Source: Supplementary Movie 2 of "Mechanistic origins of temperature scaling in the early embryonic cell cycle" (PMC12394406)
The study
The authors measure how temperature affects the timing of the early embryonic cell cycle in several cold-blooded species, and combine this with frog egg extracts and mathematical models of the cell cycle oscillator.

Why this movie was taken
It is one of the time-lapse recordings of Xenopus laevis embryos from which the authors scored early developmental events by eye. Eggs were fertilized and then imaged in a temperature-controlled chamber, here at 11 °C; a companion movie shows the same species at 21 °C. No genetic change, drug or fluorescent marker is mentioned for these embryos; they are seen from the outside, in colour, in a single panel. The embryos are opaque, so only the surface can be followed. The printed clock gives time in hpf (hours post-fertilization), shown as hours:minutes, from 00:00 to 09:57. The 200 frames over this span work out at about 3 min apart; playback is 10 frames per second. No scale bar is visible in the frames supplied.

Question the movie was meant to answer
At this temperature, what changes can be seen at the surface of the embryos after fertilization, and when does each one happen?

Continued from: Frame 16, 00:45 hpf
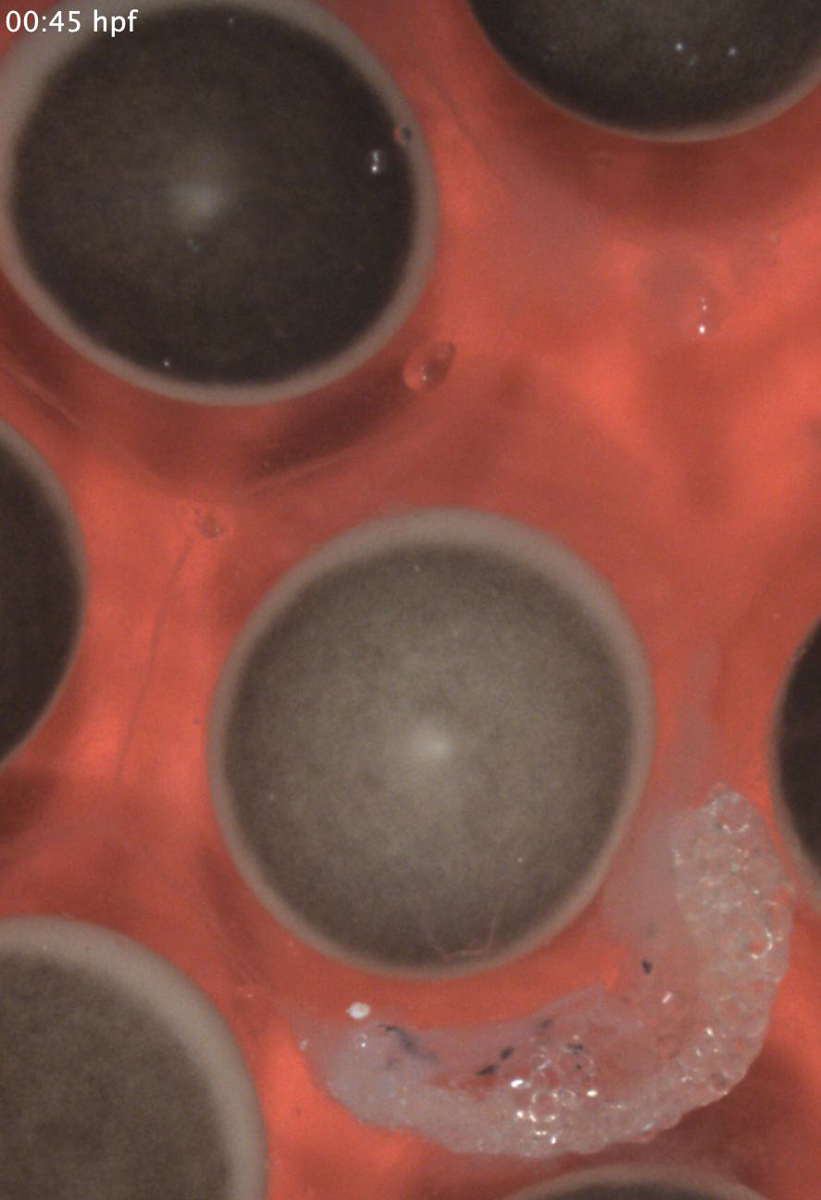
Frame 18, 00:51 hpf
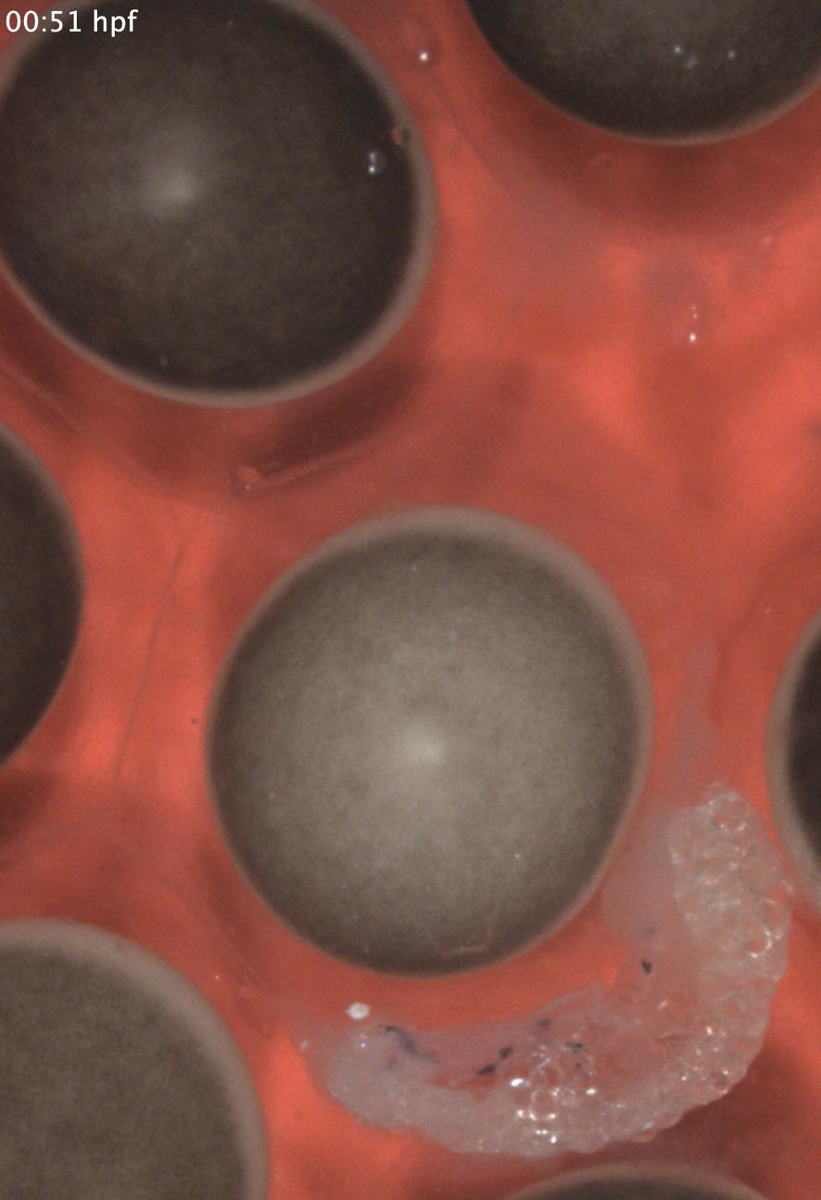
The animal cortex is now relaxing in several eggs, so the pigment drawn up by the activation contraction spreads back toward the equator. In the central egg the vegetal rim thins almost all round and nearly vanishes on some sides, while the maturation-spot-like patch moves only slightly. A roll would hide the rim on one side and widen it on the other, so this strengthens the earlier tentative reading of relaxation. The cap also looks a little paler, perhaps because its pigment granules are spread over more area.

The lower-left egg's rim narrows too. In the upper-left egg the patch drifts a further 7° or so over six minutes, slower than before, yet pigment does not retreat on the trailing side; cortical spreading is probably adding to a last slow roll.

Known work links this relaxation to falling calcium and actomyosin tension after activation. Pronuclear migration would be hidden inside. No furrow is visible, and activation without sperm entry remains possible.

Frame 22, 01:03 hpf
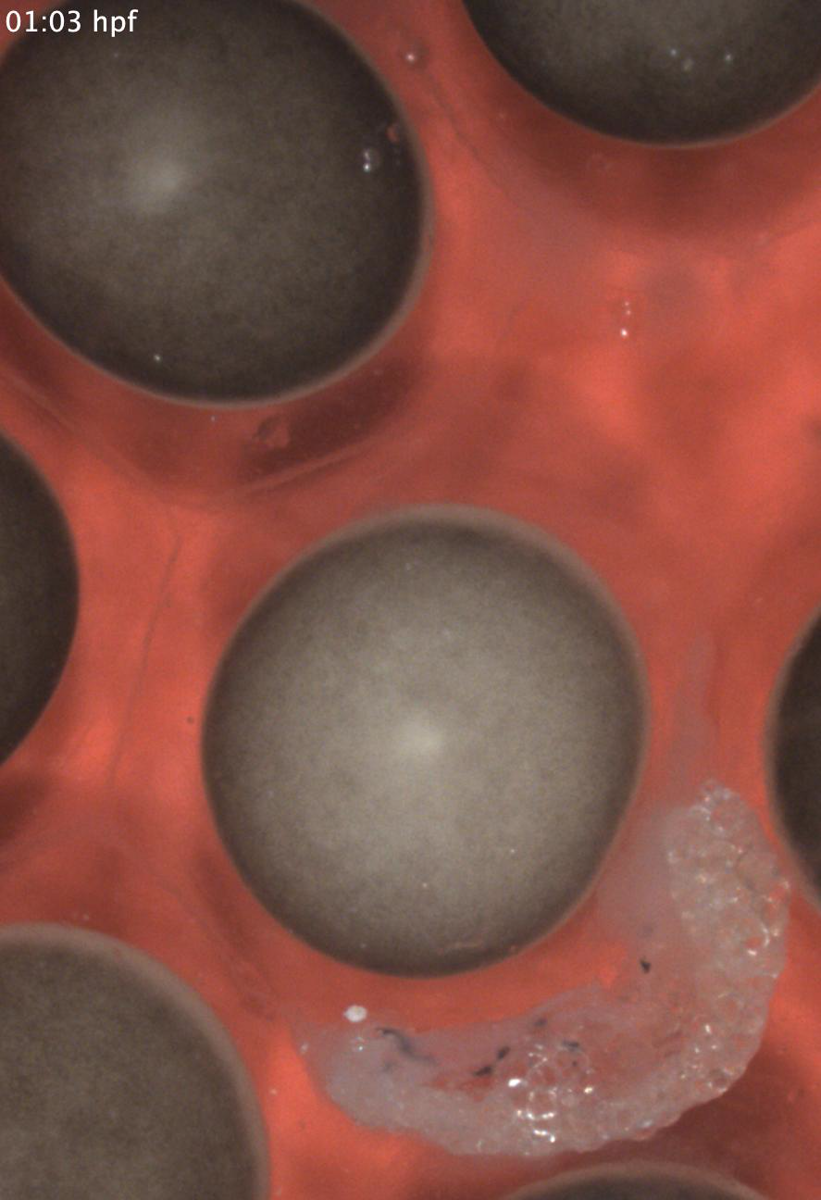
The animal cortex keeps relaxing, gradually returning pigment toward the equator. This is clearest in the upper-left egg. Its maturation-spot-like patch creeps only about 3° farther in 12 minutes, by my rough estimate, toward the upper-left margin. Rolling that way should expose more vegetal surface on the opposite side, yet the pale rim there thins to a narrow line. Cortical spreading is therefore outweighing the last of the roll. The rims of the central and lower-left eggs narrow a little too.

The upper-left cap turns paler and its patch blurs into it, perhaps because pigment granules are spreading or moving inward from the surface, though a slight change in focus or lighting is possible.

Gravity-driven righting is essentially over. If sperm entered, the sperm aster is probably growing and drawing the pronuclei together as DNA replicates, but the opaque cytoplasm hides this. No furrow is present, so fertilization remains unproven at about one hour.

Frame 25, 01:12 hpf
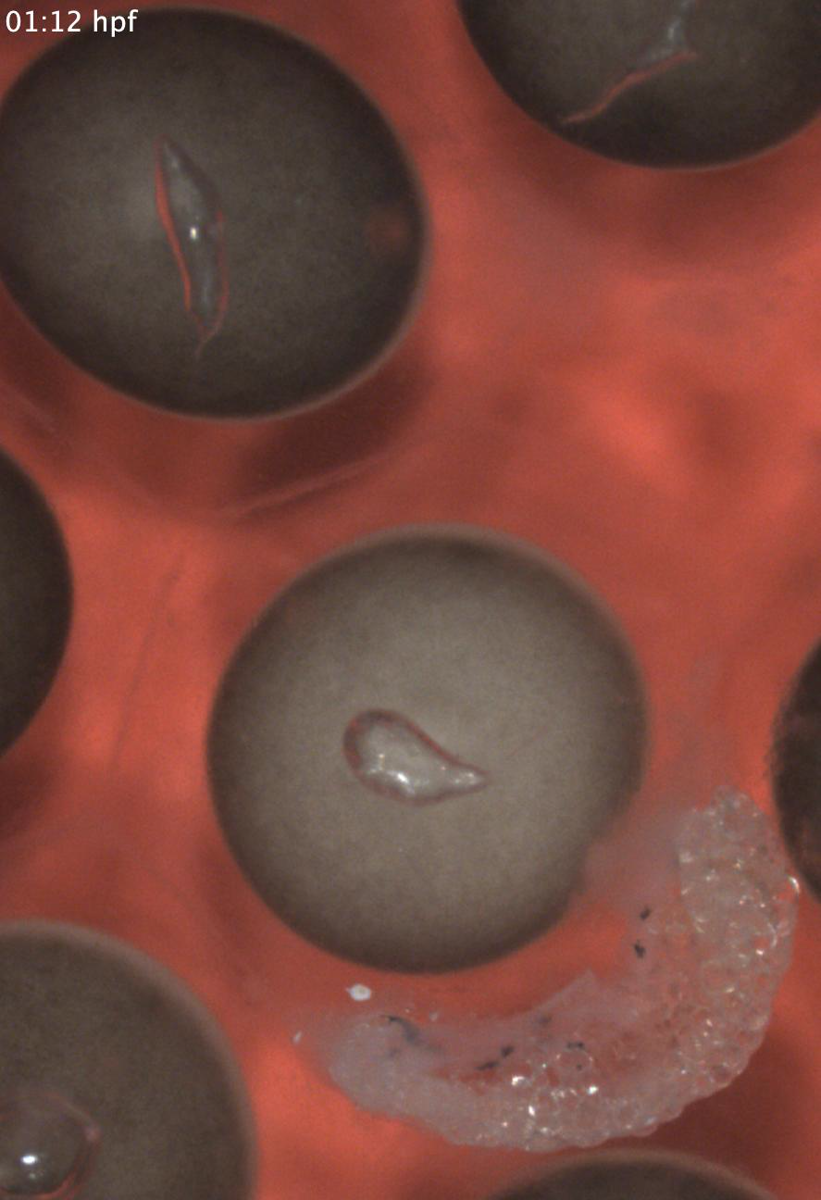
The eggs are probably still in their first cell cycle, and nothing here shows that division has begun. From 01:03 to 01:09 their pigment, rims and maturation-spot-like patches barely change, so righting and cortical relaxation have nearly finished.

The marks that appear over several eggs by 01:12 could be mistaken for furrows, but they are more likely places where jelly coats meet the liquid surface, perhaps after the medium dropped or was exchanged. They have closed, glinting outlines of different shapes, and the bubbles over the upper-left egg vanish as they appear. A Xenopus furrow instead starts as a narrow groove near the animal pole and lengthens toward the margins. The eggs also shift slightly and the central egg looks rounder, consistent with a change in outside forces or viewing conditions rather than cortical contraction.

Beneath this calm surface, fertilized eggs would probably be replicating DNA and building cyclin B, slowed by cold, but neither is visible.

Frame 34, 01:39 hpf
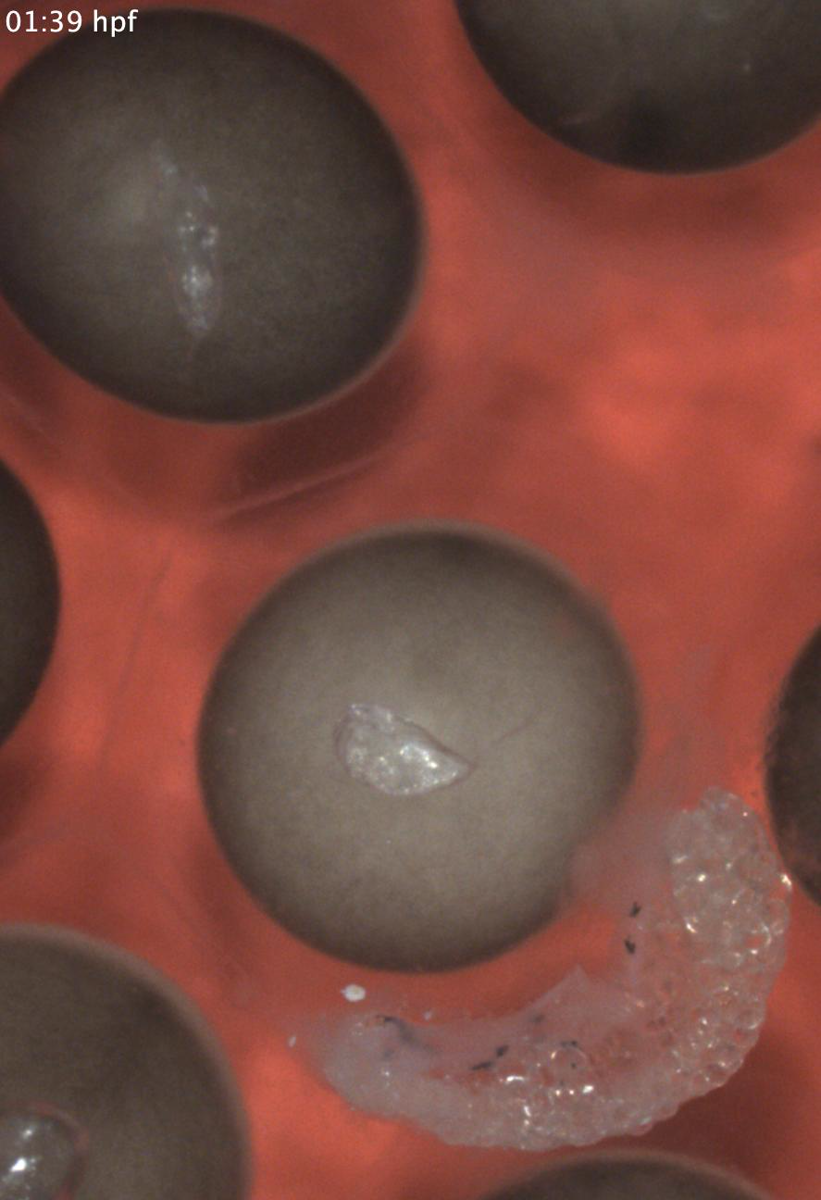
The eggs remain uncleaved at 01:39, whereas the embryos in the 21 °C companion begin first cleavage at about 1:16–1:24, so this is where the expected cold delay begins to show. If fertilized, they are probably still in the long first cycle, with DNA replication and the cyclin B build-up toward Cdk1 activation running slowly, although an activated but unfertilized egg would also stay whole.

Their pigment and rounded outlines barely change over 27 minutes, and the small drifts look passive, since the central egg moves together with the adjacent tissue. The marks over the caps turn white and granular or fade instead of lengthening toward the margins, which supports the jelly-surface reading, perhaps with some drying. A faint line leaving the central egg's mark is probably a jelly crease.

The upper-right egg shows a dark patch near its margin, faint beside its mark at first and distinct by about 01:27. Pigment gathered at a sperm entry site is possible, but a shadow is not excluded.

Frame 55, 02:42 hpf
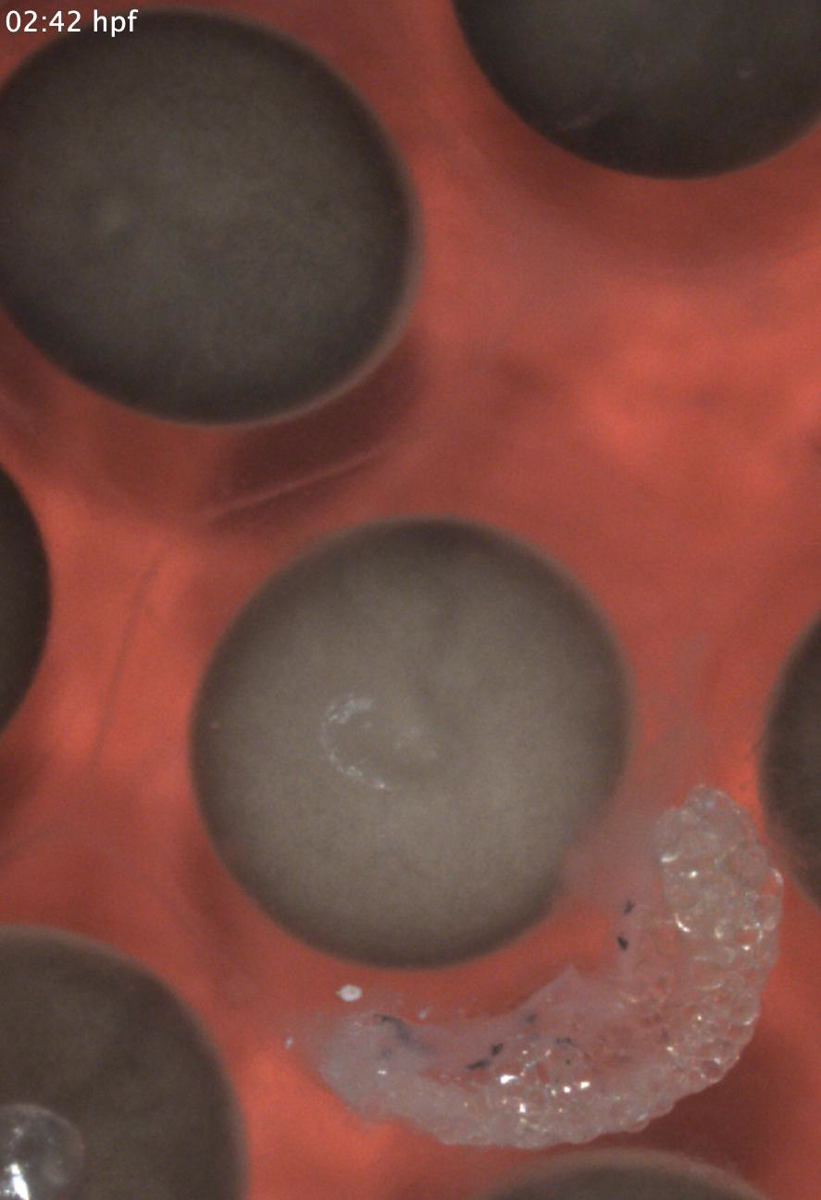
The eggs are still whole at 02:42, so at 11 °C the first cycle, if they are fertilized, has already lasted nearly 1.8 times the usual 1.5 h at 21–23 °C. A two- to threefold slowing per 10 °C, common for biochemical reactions, would put first cleavage very roughly at 3–4.5 h, so this silence does not yet argue against fertilization. Inside, DNA replication, aster growth and cyclin B accumulation are probably still advancing, but the opaque yolk hides them.

The outlines and pigment borders hold steady, with no furrow or fresh cortical contraction. The marks over the caps retreat and break up, and intact pigmented surface emerges beneath the central and upper-left eggs. That rules them out as furrows and suggests that liquid is covering the jelly again, so my suggestion of drying no longer fits. The upper-left egg's pale patch persists, consistent with a maturation spot.

The upper-right egg's dark patch fades gradually, making a sperm entry mark less secure; a dusky smear near the central egg's animal pole is equally ambiguous.

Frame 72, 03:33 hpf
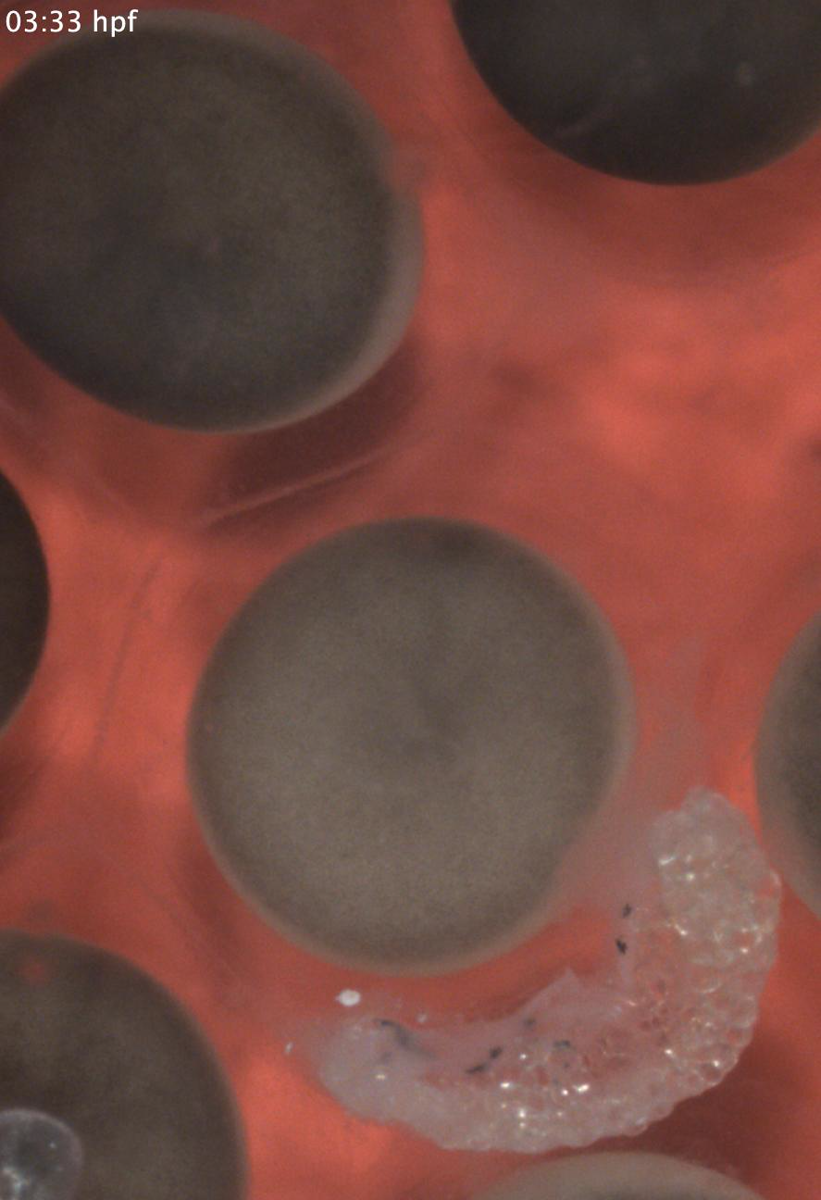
A surface contraction wave is crossing the egg cortex before any division, as expected when the cell passes through its first mitosis. In the central egg a slightly paler zone spreads outward from the animal pole at about 03:12–03:21, probably relaxing cortex. The cap behind it then darkens from the pole outward, by about 15% near the pole at 03:33, as pigment probably concentrates in contracting cortex. A similar pale-then-dark sequence appears in the upper-left egg. From about 03:30 a pale vegetal rim emerges on several sides of the central egg and widens on the upper-left egg, whose lower right rim had been broadening slowly beforehand. Rolling cannot expose opposite sides together, and the outline broadens by less than 1%, so sagging explains little.

In Xenopus such waves accompany Cdk1 activation at first mitosis, and their contraction phase requires its inactivation (PMC4227238). Cdk1 activity itself is not visible here.

A single small downward step at 02:57 shifts the central egg and neighbouring tissue together, so it is passive. The upper-left egg's pale patch gives way to a dark smear like the central egg's polar smear. A smaller pale spot becomes visible a little distance from it. No furrow is present at 03:33, already about 2.7 times the age at first cleavage in the 21 °C companion.

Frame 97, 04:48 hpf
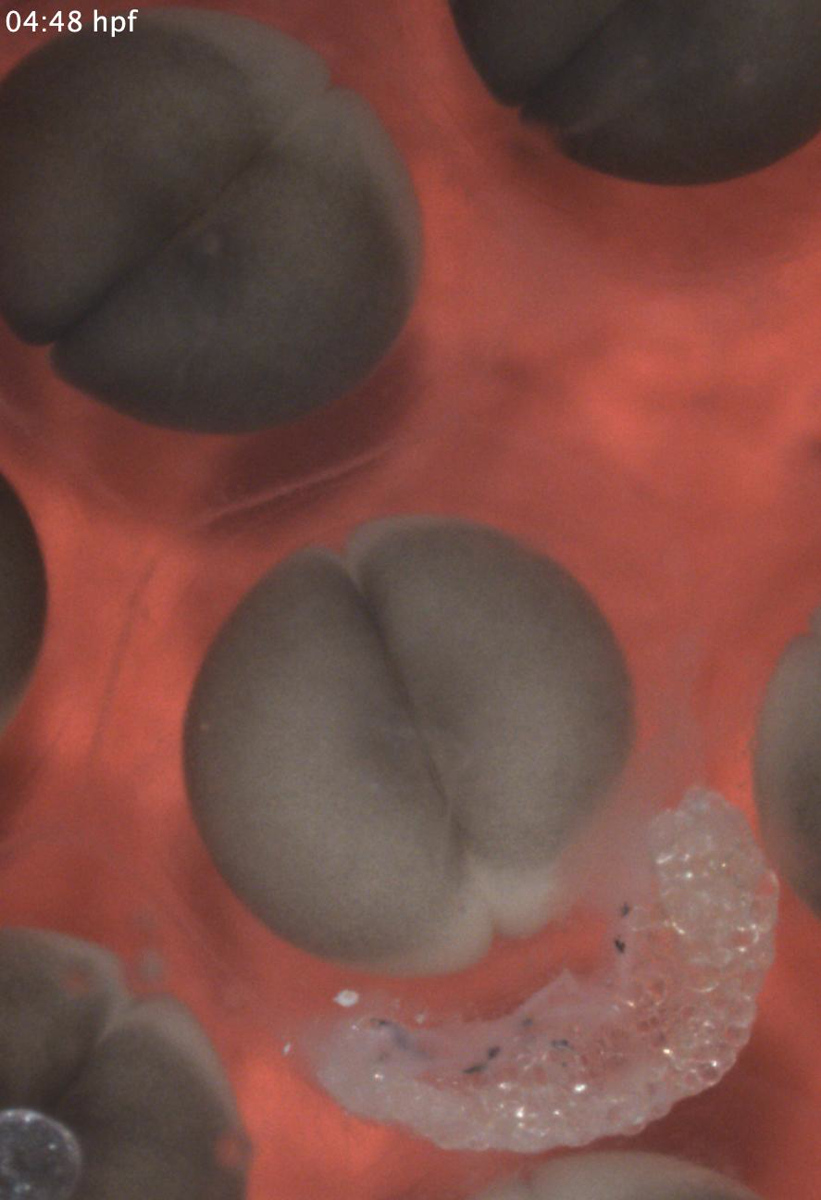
The embryos carry out first cleavage, strong evidence that they were fertilized. A furrow line is visible in the upper-right embryo at 03:57 and in the central and upper-left embryos at 04:00, about three times the age at first cleavage in the 21 °C companion (about 1:16–1:24). The lower-left egg lags, its first line appearing at about 04:09–04:12.

Before this, the contraction wave completes its passage: the darkest zone of the central cap reaches the margin near 03:39, the pale vegetal rims are widest at about 03:39–03:42, and both then largely recede by 03:57. Furrowing therefore follows about 20 min after the wave reaches the margin.

Known work explains furrowing as Cdk1 activity falling at mitotic exit, letting aster microtubules activate RhoA and position an actomyosin band. The pale line in each furrow is probably unpigmented membrane added as it deepens. The line then narrows and darkens as the blastomeres round and press together, while pale wedges and notches form where the furrow reaches the equator. Deeper progress is hidden.

The central furrow swings about 15–20° by 04:48, so the embryo rotates or its blastomeres shear. No second furrow is visible.

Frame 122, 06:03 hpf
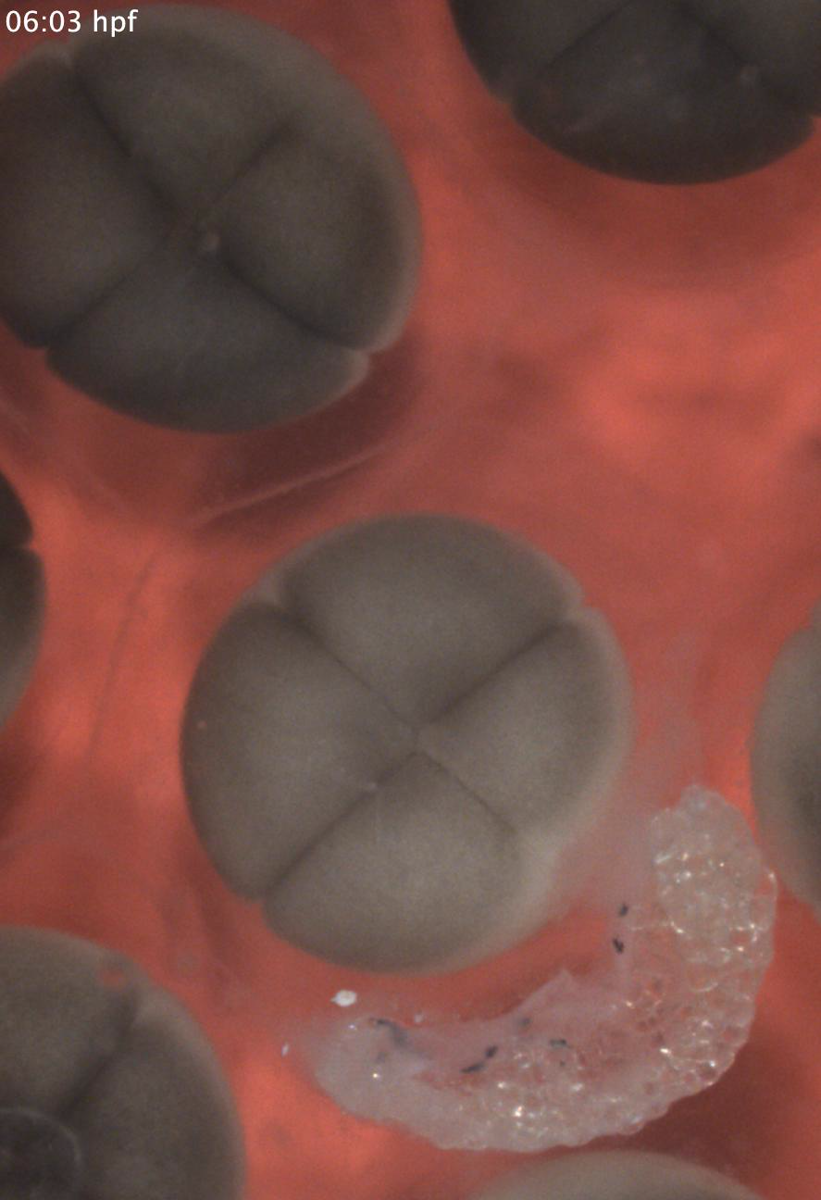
The embryos complete a second cell cycle and divide again, at right angles to the first furrow. In the central embryo both blastomeres show a faint new furrow at 05:27, and in the upper-left both do so at 05:33–05:36, so sister nuclei are entering and leaving mitosis nearly together. The lower-left embryo follows by about 05:48. The second furrow comes 87 min after the first in the central embryo and about 93 min after it in the upper-left, against about 28 min in the 21 °C companion: roughly threefold slower, close to the delay of first cleavage.

Known work explains the right-angle plane by each spindle aligning with its cell's long axis. Fine folds beside the new furrow in the central embryo fit cortex pulled toward a contractile band; the grooves then deepen and darken.

Both ends of the central embryo's first furrow swing another 20–25° in the same sense, mostly before second cleavage, favouring whole-embryo rotation over shear. A small pale spot beside the crossing of the upper-left furrows keeps its place through the division. It lies away from where the earlier broad pale patch faded, so it is probably a different structure, perhaps a polar body near the animal pole.

